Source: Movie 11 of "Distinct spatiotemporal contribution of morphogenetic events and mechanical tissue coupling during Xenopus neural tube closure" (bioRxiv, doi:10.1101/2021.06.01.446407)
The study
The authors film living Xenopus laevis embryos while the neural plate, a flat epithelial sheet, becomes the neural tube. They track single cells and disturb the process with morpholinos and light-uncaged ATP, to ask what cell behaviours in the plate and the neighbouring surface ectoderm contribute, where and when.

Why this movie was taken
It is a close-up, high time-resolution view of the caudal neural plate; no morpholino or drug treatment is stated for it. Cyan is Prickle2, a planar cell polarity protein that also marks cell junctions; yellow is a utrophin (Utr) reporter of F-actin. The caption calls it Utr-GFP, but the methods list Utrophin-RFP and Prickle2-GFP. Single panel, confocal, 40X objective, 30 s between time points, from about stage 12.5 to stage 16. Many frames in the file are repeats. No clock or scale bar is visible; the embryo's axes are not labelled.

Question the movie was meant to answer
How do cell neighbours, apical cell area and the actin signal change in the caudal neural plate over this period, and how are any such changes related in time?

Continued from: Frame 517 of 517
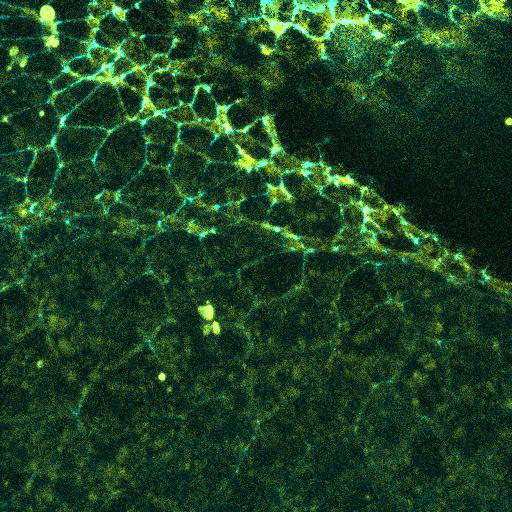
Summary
The neural plate is an epithelium whose junctions can be remodelled and whose apices can contract. The file's 517 frames are all distinct, so the movie lasts about 258 min at 30 s per frame. To about 171 min (frames 1–343), cells slid, exchanged neighbours and divided: at least seven divisions were seen by 120 min, each remaking contacts. Short contacts collapsed to vertices over many minutes and new ones grew. A followed group of ten cells became about 1.7 times longer and 0.6 times as wide by 150 min (frame 301) at constant total area, which is convergent extension. Medial F-actin stayed faint. By about 217 min (frame 435) several apices had shrunk. At 232–239 min (frames 465–479) individual cells constricted strongly as their medial Utr rose severalfold, probably through actomyosin, though myosin was not imaged. A one-step change near 245 min (frames 489–491) exposed a strongly constricted, Utr-rich cluster. To the end, near 258 min, constricted cells stayed small, the tissue compressed, and its curved flank bordered an unresolved gap that may be a groove. Lower cells stayed broad and dim. I called them plate, but they may be surface ectoderm.

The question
This movie answers it largely. Neighbour exchange came first, with convergent extension at nearly constant area and without sustained medial actin gain (frames 67–343, best at 133, 199 and 297). In the followed group, area fell by about a quarter between frames 301 and 426, as extension slowed; curvature may exaggerate this. Extension had essentially stopped when strong shrinkage and medial Utr gain appeared together in the same cells (about 460–479). From frame 426 to the end the group lost more than half its area, almost all by narrowing. The main phases are therefore sequential, with limited overlap: a few contacts were still collapsing or lengthening at 435–465. Later, no exchange clearly completed, although poorer visibility could hide some.

Curvature and refocusing hide the true onset. The axes are unlabelled, so the extension cannot be assigned to the head–tail axis from this movie alone. Order is supported; causation is not.

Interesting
1. Small, Utr-rich cells meet broad, dim cells along an actin-rich line (frames 495–517). It could be the neural–surface ectoderm boundary, perhaps a contractile cable, with ectoderm advancing toward the plate. Confidence is low to moderate, because a fold seen edge-on could look similar. Test with Sox3 and epidermal keratin staining, three-dimensional imaging and laser cuts along the line.

2. Strongly constricted cells touch broad, dark ones, and the small apices I followed did not reopen. Cells may trigger contraction individually and then ratchet it. Constricted and expanded apices also alternate in fixed Xenopus neural plates, where pulled neighbours may stretch passively [PMC10733383]. I am confident of the patchiness, less of ratcheting, and uneven reporter expression could add to the contrast. Test with a calcium sensor, a myosin reporter, a membrane reference and mosaic myosin inhibition.

3. Short contacts look rich in Prickle2 and Utr whether they shrink or grow, but the trend differs: one shrinking contact gained both (frames 199–223), while two growing ones lost enrichment as they lengthened. This fits published Prickle2 dynamics in the Xenopus neural plate [PMC6115189]. Confidence is moderate, since I measured few contacts and short ones lie close to bright vertices. Test with a membrane reference, a myosin reporter and recoil after ablation, with and without Prickle2 knockdown.

